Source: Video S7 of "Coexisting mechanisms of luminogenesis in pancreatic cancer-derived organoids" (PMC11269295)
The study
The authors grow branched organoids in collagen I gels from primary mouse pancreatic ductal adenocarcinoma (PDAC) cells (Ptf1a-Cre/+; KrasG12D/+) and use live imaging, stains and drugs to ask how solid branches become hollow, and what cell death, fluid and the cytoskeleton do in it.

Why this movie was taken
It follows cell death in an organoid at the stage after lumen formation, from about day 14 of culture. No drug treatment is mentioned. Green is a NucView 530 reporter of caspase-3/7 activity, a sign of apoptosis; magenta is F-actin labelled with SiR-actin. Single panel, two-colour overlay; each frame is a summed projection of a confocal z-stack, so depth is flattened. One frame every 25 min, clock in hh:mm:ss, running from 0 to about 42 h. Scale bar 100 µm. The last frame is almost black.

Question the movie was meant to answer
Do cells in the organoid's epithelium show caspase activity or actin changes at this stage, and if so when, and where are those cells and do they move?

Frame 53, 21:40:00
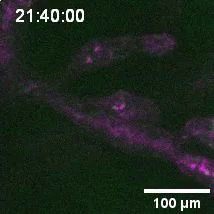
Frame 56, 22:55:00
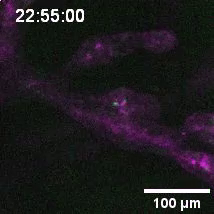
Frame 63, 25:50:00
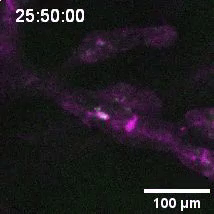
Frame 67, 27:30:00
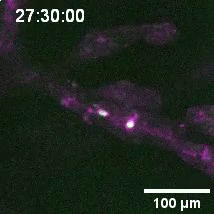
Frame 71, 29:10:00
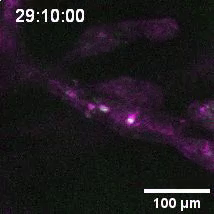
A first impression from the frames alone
Massive actin condensation precedes detectable caspase activity by two to three hours. Seen: actin gathers at the first stem site by 23:45 and at the bulb by 24:10, and both are intense by 25:00. NucView appears at the first site at 25:50 and in the bulb at 27:05. The bulb rounds from an elongated mass while still NucView-negative. Equally bright actin without NucView beside a positive site argues against bleed-through. Known: in classical apoptosis, caspase-cleaved ROCK1 drives cortical contraction, so contraction is usually expected after caspase activation. Inference: contraction may be upstream here, for example extrusion-like squeezing by neighbours or mechanical crowding that triggers death. NucView needs cleavage and DNA binding, so part of the delay may be the sensor. The delay also varies widely between sites, from about 25 min to 3 h.

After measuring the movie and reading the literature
Actin brightens before the caspase death signal
In one movie of these pancreatic cancer organoids, actin brightened before a caspase death reporter lit up at 12 of 16 sites, usually by less than two hours, and the source paper already marks this order in a figure for the very same cell.

Whether contraction acts upstream of death cannot be tested here: there is no caspase or myosin inhibition, no fast sensor and no mosaic actin label in the available movies. What can be tested is the order in which two signals become visible.

That order is real. In the bulb, actin starts rising at 24:10 and is near its plateau by 25:25, while green stays no higher than bleed-through predicts until 26:40, then jumps about sevenfold in one 25 min frame. At the first site actin rises from 23:45 and green appears at 25:50. At half of each channel's own rise the lags are about 128 and 43 min, so 'two to three hours' describes first-visible onset.

Counted over the main movie, after merging close detections, actin was earlier in 12 of 16 green onsets, tied in 3 and later in 1; 12 of 16 leads exceeded the 95th percentile of control times. Long leads are the exception: only 3 of 16 had actin past half its rise for four or more frames, and 5 of 16 had no half-rise lead. Conversely, 14 of 18 lasting actin spots turned green and 4 did not. In the basal-elimination movie one expelled cell clearly shows a lead of about 2 h; the automatic counts there show mostly no lead (44 of 54) but are dominated by debris and saturated actin, so I claim no rate.

One part of the note fails. The bulb does not clearly round before NucView: its elongation barely changes until caspase onset, its area shrinks afterwards, and rounding comes hours later. In this one bulb, accumulation comes first, while visible contraction fits the textbook order after caspase.

The source paper already shows the observation. Fig 3D is the same field and clock, with an orange arrow on this bulb at 26:15 for increased actin but no caspase signal yet, and the Discussion suggests crowding and live-cell extrusion. Supplementary Figs S1-S3 add no timing. What is left is the lag and the counts. Elsewhere both orders are known: envelopment before caspase in fly polar cells and live extrusion in MDCK, against caspase-first extrusion in the fly notum.

Verdict: a real observation, measured here, but already in the source paper; sensor delay (0.4) and a true pre-caspase stage (0.5) are close to evenly matched. A fast caspase sensor, mosaic actin and caspase inhibition would decide.

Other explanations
1. Sensor lag or threshold: low caspase activity already drives ROCK1-type contraction while NucView is dim. For: most leads are short, 3 of 16 events show some early green excess and 1 is reversed. Against: no green excess in the bulb for about 2 h, but an undetected low level cannot be excluded. 0.4 as the main cause.
2. The actin lies in neighbours or another depth. For: the green spot (36-40 px) is smaller than the actin mass (90-99 px), which keeps a tail; a nuclear dye in a whole cell looks the same. Untestable here; 0.3 as a contributor.
3. Bleed-through, codec or display scaling. Against: no excess green under bright actin; separate channels of Fig 3D show the same order. 0.03.
4. Coincidence with actin made for another reason. Against: 12 of 16 leads exceed the 95th percentile of control times. For: same-place controls are not a full null, and 4 of 18 actin spots did not turn green. 0.05.

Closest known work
Nearest: PMC11269295 (the source, opened): same cells and frames, order explicitly marked; what is left is only the measured lag and counts. PMC5520696 (opened): Drosophila polar cells are enveloped and apically detached before caspase activation and without needing it, while later shrinkage needs it; similar sequence, other tissue, and no SiR-actin/NucView timing. PMC12571905 (opened): crowding makes live MDCK cells shrink and extrude before death; no organoid actin timing. PMC9233712 (opened): fly notum, caspase always precedes extrusion and actomyosin rises in the last 10 min; opposite order. PMC7810754 (opened): MDCK, neighbour response coincides with caspase signal. PMC9445099 (opened): same group's organoids, extrusion into the lumen and apoptosis; no actin-caspase order in the passages read. PMC8860846: search hit only.

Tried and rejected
Bleed-through: tested, rejected. Display scaling: background green varies 13-51 between frames, so all values are background-subtracted. Codec artefact: rejected for the key events by Fig 3D's separate channels. Bulb rounding before NucView: not supported. mmc9 event rate: rejected as unreliable (debris, saturated actin), though its 44 of 54 without lead is reported. Double-counting: 18 events cut to 16; they may still not all be separate cells, and some green onsets share a frame (59 and, before merging, 43 and 74). Corrected from my first version: I had said early green never exceeds bleed-through; at 3 of 16 events it does.

